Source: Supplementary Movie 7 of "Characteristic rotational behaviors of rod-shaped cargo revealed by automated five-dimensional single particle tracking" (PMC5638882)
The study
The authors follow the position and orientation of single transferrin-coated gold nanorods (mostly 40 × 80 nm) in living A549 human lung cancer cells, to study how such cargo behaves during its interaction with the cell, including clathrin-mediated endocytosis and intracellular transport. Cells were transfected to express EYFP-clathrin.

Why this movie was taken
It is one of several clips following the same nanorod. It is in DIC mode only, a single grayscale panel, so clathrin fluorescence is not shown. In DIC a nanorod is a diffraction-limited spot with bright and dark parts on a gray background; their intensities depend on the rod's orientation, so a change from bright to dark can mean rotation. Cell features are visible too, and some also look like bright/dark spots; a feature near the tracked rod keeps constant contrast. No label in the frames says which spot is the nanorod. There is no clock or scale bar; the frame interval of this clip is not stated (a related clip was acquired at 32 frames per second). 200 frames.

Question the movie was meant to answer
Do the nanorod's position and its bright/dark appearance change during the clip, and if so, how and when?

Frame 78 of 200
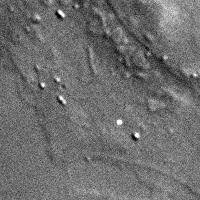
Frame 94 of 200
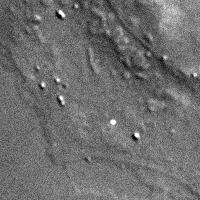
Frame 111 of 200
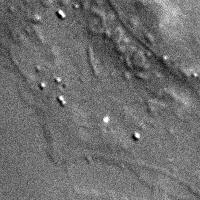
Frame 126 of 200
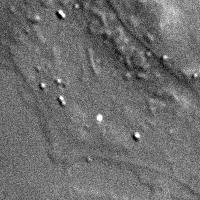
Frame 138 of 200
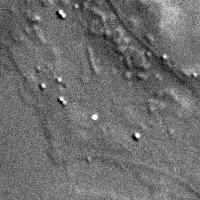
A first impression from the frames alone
Fast reorientation is suppressed during the glide and returns only after a delay once travel ends. Seen: contrast reverses often up to frame 83. From about 84 the spot is almost always strongly bright while it glides. Travel ends near 146, but repeated reversals return only at 161-177. Inference: the change that frees rotation is not the same event as the stop. Motors or a second attachment may hold the vesicle after progress ceases, and let go later. This is one rod and one run, saturation hides small wobbles, and the rod is also mostly bright at rest after 178.

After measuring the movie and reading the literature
Vesicle can stay orientation-locked after its ride
In 2 of the 4 transport movies examined, a gold rod carried in a cell vesicle kept nearly one orientation during a run, stayed so briefly after the main movement ended, and then began turning again.

The claim that motors hold the vesicle after it stops is untested: there is no motor or microtubule label, no raw angle, and one run per movie. A test of whether faster movement goes with less contrast change was not significant in 4 of 4 movies. What follows is a sequence seen in 2 of 4 transport movies.

A gold nanorod gripped in a vesicle reports turning by its bright and dark lobes. In the main movie the spot reverses often before the glide: 35% of frames are dark in 61-83. In 84-160 none of 77 frames is dark and only five leave the bright state. At 161-177 reversals return; from 178 the spot is bright except frame 195. A change-point fit blind to motion puts boundaries at 84, 161 and 177. Static bodies stay constant, so focus is not the cause. Clipping-aware fits leave some wobble but make large hidden swings unlikely.

The delay is less certain than the lock. The leftward glide ends at frame 142, 19 frames before reversals return, but a small upward shift puts the last stop at 154.5 (150.5-159), leaving about 2-10 frames. The link with travel is also incomplete: the rod crept 0.29 px/frame while reversing in 61-83 and was locked at rest in 53-60 and after 178.

Movie 11 repeats the sequence with a dark lock: x stop 49.5, y stop about 56, no flips in 51-70, reversals from 71. Its unlocking coincides with a 4 px jump, part of which may be a lobe switch, and it later moves 9 px while reversing. Movie 8 reverses while travelling and locks at rest; Movie 12 lacks the sequence and also locks at rest.

I favour a vesicle switching between constrained and loose states, the constrained state covering these two runs and outlasting their main movement. The main rod's return to the same place and contrast suggests it stayed tethered. Chance overlap of independent switching with the runs is a serious rival.

The paper plots this rod only to 560 s, before Movie 7 (Fig. 3). Supplementary Fig. 12 already plots the Movie 11 case without noting a delay, Supplementary Fig. 11 shows fluctuating intensity in transport, and the text links rotation at a reversal to motor rearrangement. The nearest other paper opened, PMC11304332, reports rotational switching in endosome pauses. The authors' 2012 axonal paper could not be opened and may cover pauses without rotation. What is left as new is two single-run examples of late unlocking.

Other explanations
1. Chance overlap of independent lock/unlock switching with the runs (about 35%). For: locks at rest in the main movie, Movie 8 and Movie 12; movement with reversals in the main movie 61-83, Movie 8 72-101 and Movie 11 201-274; 0 of 4 shift tests significant. Against: lock and run begin within a few frames of each other in 2 of 4 movies, and both unlock after the main stop.

2. No real delay: unlocking goes with the last small displacement (about 40%; overlaps the other readings). For: main y stop 154.5 (150.5-159); Movie 11 jumps ~4 px at the unlocking frame, a check. Against: the Movie 11 jump may be partly a switch from tracking the dark lobe to the bright one (peak tracking); ~8-18 quiet frames precede it.

3. Saturation hides rotation in 84-160 (about 10%). For: A changes by 11 per frame against ~7 simulated. Against: dips and dark frames are detected by the same measure; Movie 11's lock is dark, not clipped bright.

4. Focus or drift artefact (<5%). Against: static bodies keep filtered sd 2-6 on means 85-111.

5. The rod turns inside a larger vesicle rather than with it (about 15%). Not testable; the paper argues rods lose independent rotation relative to the vesicle.

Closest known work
Nearest opened besides the source: PMC11304332 (passages read). Transferrin-coated gold nanorods in endosomes of U2OS cells; discontinuous 3D rotations in pause and run (878 and 385 events), with Markovian switching in pauses before movement resumes, read as motor exchange. Same: pauses contain distinct rotational modes. Left as new: two single-run examples in which reversals return some frames after the main movement ends; I did not see a stop-to-unlock lag in the passages read.

PMC5638882 (source; opened): same kind of behaviour; Movie 11 traces already plotted; no lag stated in what was read.

Gu et al. 2012 Nat Commun 3:1030, Rotational dynamics of cargos at pauses during axonal transport: in the supplement reference list, not returned by my searches, NOT opened. From memory, a lead only, it reports pauses with and without rotation and could cover this finding.

PMC12937800 (abstract opening only): pauses are active, motor-driven states.
PMC9767927 (abstract opening only): kinesin-coated rods rotate while travelling in vitro, a counter-case.
PMC6026372: not in the open collection.

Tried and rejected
Saturation as the full explanation: large hidden swings unlikely by censored fits and simulation; small wobble remains. Duplicate or spliced frames: none in the main movie. Focus/drift: static bodies steady. A general speed-contrast coupling: tested, not significant in 4 of 4 movies. Not done: angle conversion (clipped, display-scaled file); Movie 10 not opened; Movie 5 not measured; Movies 2 and 6 decoded but not viewable and not analysed.

